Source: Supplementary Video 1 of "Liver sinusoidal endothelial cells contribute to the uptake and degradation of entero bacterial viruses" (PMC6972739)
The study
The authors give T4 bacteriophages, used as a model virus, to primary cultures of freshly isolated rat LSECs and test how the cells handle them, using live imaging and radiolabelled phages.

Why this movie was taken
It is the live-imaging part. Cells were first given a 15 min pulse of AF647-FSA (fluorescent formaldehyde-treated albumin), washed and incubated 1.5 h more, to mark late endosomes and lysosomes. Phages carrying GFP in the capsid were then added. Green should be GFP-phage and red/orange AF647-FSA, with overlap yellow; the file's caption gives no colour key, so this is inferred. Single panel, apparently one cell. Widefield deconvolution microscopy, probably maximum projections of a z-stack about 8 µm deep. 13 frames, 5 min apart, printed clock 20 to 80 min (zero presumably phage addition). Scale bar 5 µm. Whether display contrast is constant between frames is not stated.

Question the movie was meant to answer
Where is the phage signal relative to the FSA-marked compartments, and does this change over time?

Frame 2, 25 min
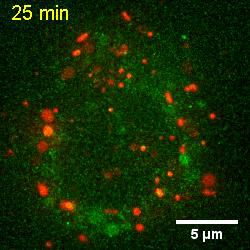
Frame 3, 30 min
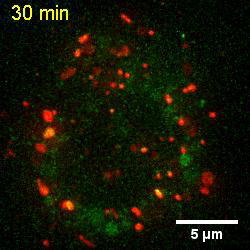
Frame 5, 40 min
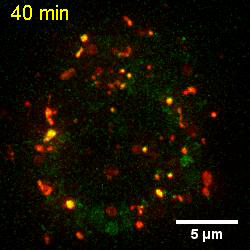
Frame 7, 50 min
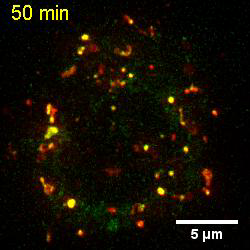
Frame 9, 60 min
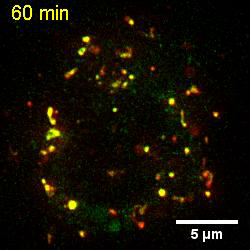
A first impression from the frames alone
Neighbouring lysosomes fill with phage at very different times, and a few hardly fill. Seen: the lower-left body gains GFP from 25-30 min, the right-edge body clearly only by 70 min, while the vesicle just below it is rich by 60 min. Right of the nuclear region one compact vesicle becomes strongly GFP-positive while a dim FSA body right beside it stays nearly GFP-free to the end. Inference: FSA-loaded compartments may differ in fusion competence, maturity or access to incoming endosomes, so proximity alone does not set delivery. The close pairs also act as internal controls against uniform display change and simple bleed-through.

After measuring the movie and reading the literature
Lysosomes fill with virus at staggered times
In one rat liver endothelial cell, neighbouring lysosome-like bodies filled with fluorescent phages at clearly different times over an hour, yet 33 of 40 ended with a similar phage-to-marker ratio; why some fill late is not settled by this movie.

Liver sinusoidal endothelial cells clear blood-borne particles into lysosomes. This movie follows GFP-phages reaching compartments already marked with FSA. It is one cell with no second movie, so nothing below extends beyond the bodies counted.

What is seen. Compartments fill at different times. Among 40 tracked bodies, 12 were half-filled before 40 min and 12 only at 55 min or later. The SD of 11 min is well above the 2.5-5 min that noise would give, and it survives in unsaturated and sharp subsets. Of 51 close pairs, 33 differ by at least 10 min. The named pairs hold with corrections: the right-edge body is already detectable at 45 min, and the dim body beside the bright vesicle ends near 0.4 against 1.45, poor but not empty.

What the first reader did not stress is convergence. Thirty-three of 40 bodies finish at a phage/FSA ratio of at least 0.75, including 8 of 12 late fillers; only 3 stay below 0.5. Variation between bodies falls from 0.83 to 0.25.

What went against me. I first thought chance delivery was enough. It reproduces the timing spread, but with timing and convergence tested together it fails for all 40 bodies and is marginal for the 27 unsaturated ones (best joint probability 0.03). Chance also rarely yields the observed tendency of FSA-rich bodies to fill first (rho -0.54). That tendency is not significant in the sharpest bodies, and early rank persists no more than chance predicts.

My reading is staggered receipt followed by content exchange that evens the ratios, about 45%. Late bodies also gain FSA relative to early ones, as exchange would predict, but shrinking shape, focus or display compression could do the same. Intrinsic differences in fusion or maturity, the reader's inference, remain open at about 30%. No fusion event, pH, Rab7 or depth is visible, so mechanism is untested. Close pairs do exclude uniform scaling as the source of the differences, and Fig. S3 supports a true gain of GFP.

The source gives whole-field correlation, 0.239 to 0.828, and 'gradual accumulation', with no per-compartment analysis. The nearest opened paper, PMC5026700, already shows heterogeneous lysosomes exchanging content and receiving cargo unequally. What remains new is the filling-time distribution and its convergence for phage in one LSEC: real, modest, and a known kind of behaviour.

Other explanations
1. Intrinsic differences in fusion rate, maturity or access (the reader's idea), about 30%.
For: FSA-rich bodies fill earlier, rho -0.54, n=40, which equal-rate chance rarely gives (at most 0.003 of runs); unsaturated rho -0.41, n=27, 0.03-0.08 of runs.
Against: not significant in the 20 sharpest (-0.37, p=0.11); 8 of 12 late fillers catch up; G/R at 45 min predicting final G/R (0.73) is no more than chance gives (0.62-0.68). Needs pH, Rab7 or Arl8 markers; cannot be run.

2. Focus, shape or non-linear display, about 20%.
For: late bodies shrink (right-edge body fitted width 5.5 to 2.0 px) and brighten; 13 of 40 saturate in green; contrast and gamma unstated; the dim diffuse bodies may be out of focus.
Against: frames are probably projections of the 8 µm stack (Fig. 2 legend, S2 table); t50 unrelated to initial width (rho 0.02); the sharp half is equally spread. 3D depth cannot be checked.

3. Equal-rate chance alone, about 5%: rejected for all 40 bodies, marginal for the 27 unsaturated.

4. Uniform display scaling or bleed-through, near zero as cause of the differences: cannot reorder bodies; S3 shows the acquired green maximum rising while its mean is flat.

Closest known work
Nearest: PMC5026700 (opened, passages), NRK cells. Pre-loaded terminal compartments are heterogeneous (about 18-22% neutral), linked by kissing and fusion in a dynamic equilibrium; fusions with hydrolase-inactive lysosomes were seen less often than with active endolysosomes. Same: unequal delivery and content mixing. Different: not LSEC, not phage; no filling-time distribution in the passages read.
PMC514717 (opened, passages): pig LSEC, prelabelled lysosomes plus second ligand; no overlap at 10 min, overlap at 2 h, partial for FITC-AGG. Same two-label design; fixed time points.
PMC3200357 (opened, passages): dextran in 55% of Rab7/LAMP1 vesicles at 30 min, over 90% later; fixed time points.
PMC6972739 (source, opened): same movie, field averages only.
PMC11498936 and PMC5379943 (search openings only): slow heterotypic fusion depending on vesicle size; Arl8b/PLEKHM1 delivery.
Left as new: per-body filling times and their convergence for phage in one LSEC.

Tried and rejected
Against my first reading: equal-rate random delivery matched the timing spread alone but failed jointly with convergence. I withdrew the claim that chance suffices.

Negative or opposing results:
- Neighbour similarity in timing: none (12.8 vs 13.0 min shuffled, p=0.43, 47 pairs under 28 px; a check's '1.5 µm' label should read 2.3 µm).
- Radius rho 0.15, p=0.37; left-right rho 0.30, p=0.06.
- FSA content against timing not significant in the 20 sharpest bodies.
- Persistence of G/R from 45 to 80 min no higher than chance.
- Blur against timing rho 0.02; the same width measure does correlate with FSA brightness (0.45).
- Noise and saturation as the sole cause of the timing spread: rejected.
- Final G/R is weakly tied to initial FSA (rho 0.35, p=0.026).

Limits: 14 of 54 detections excluded for merging or weak signal; automatic tracks can switch between close bodies; frame 1 unused (green background median 171). The eight searches' titles and openings showed no filling-time distribution per lysosome in LSECs; PMC only.

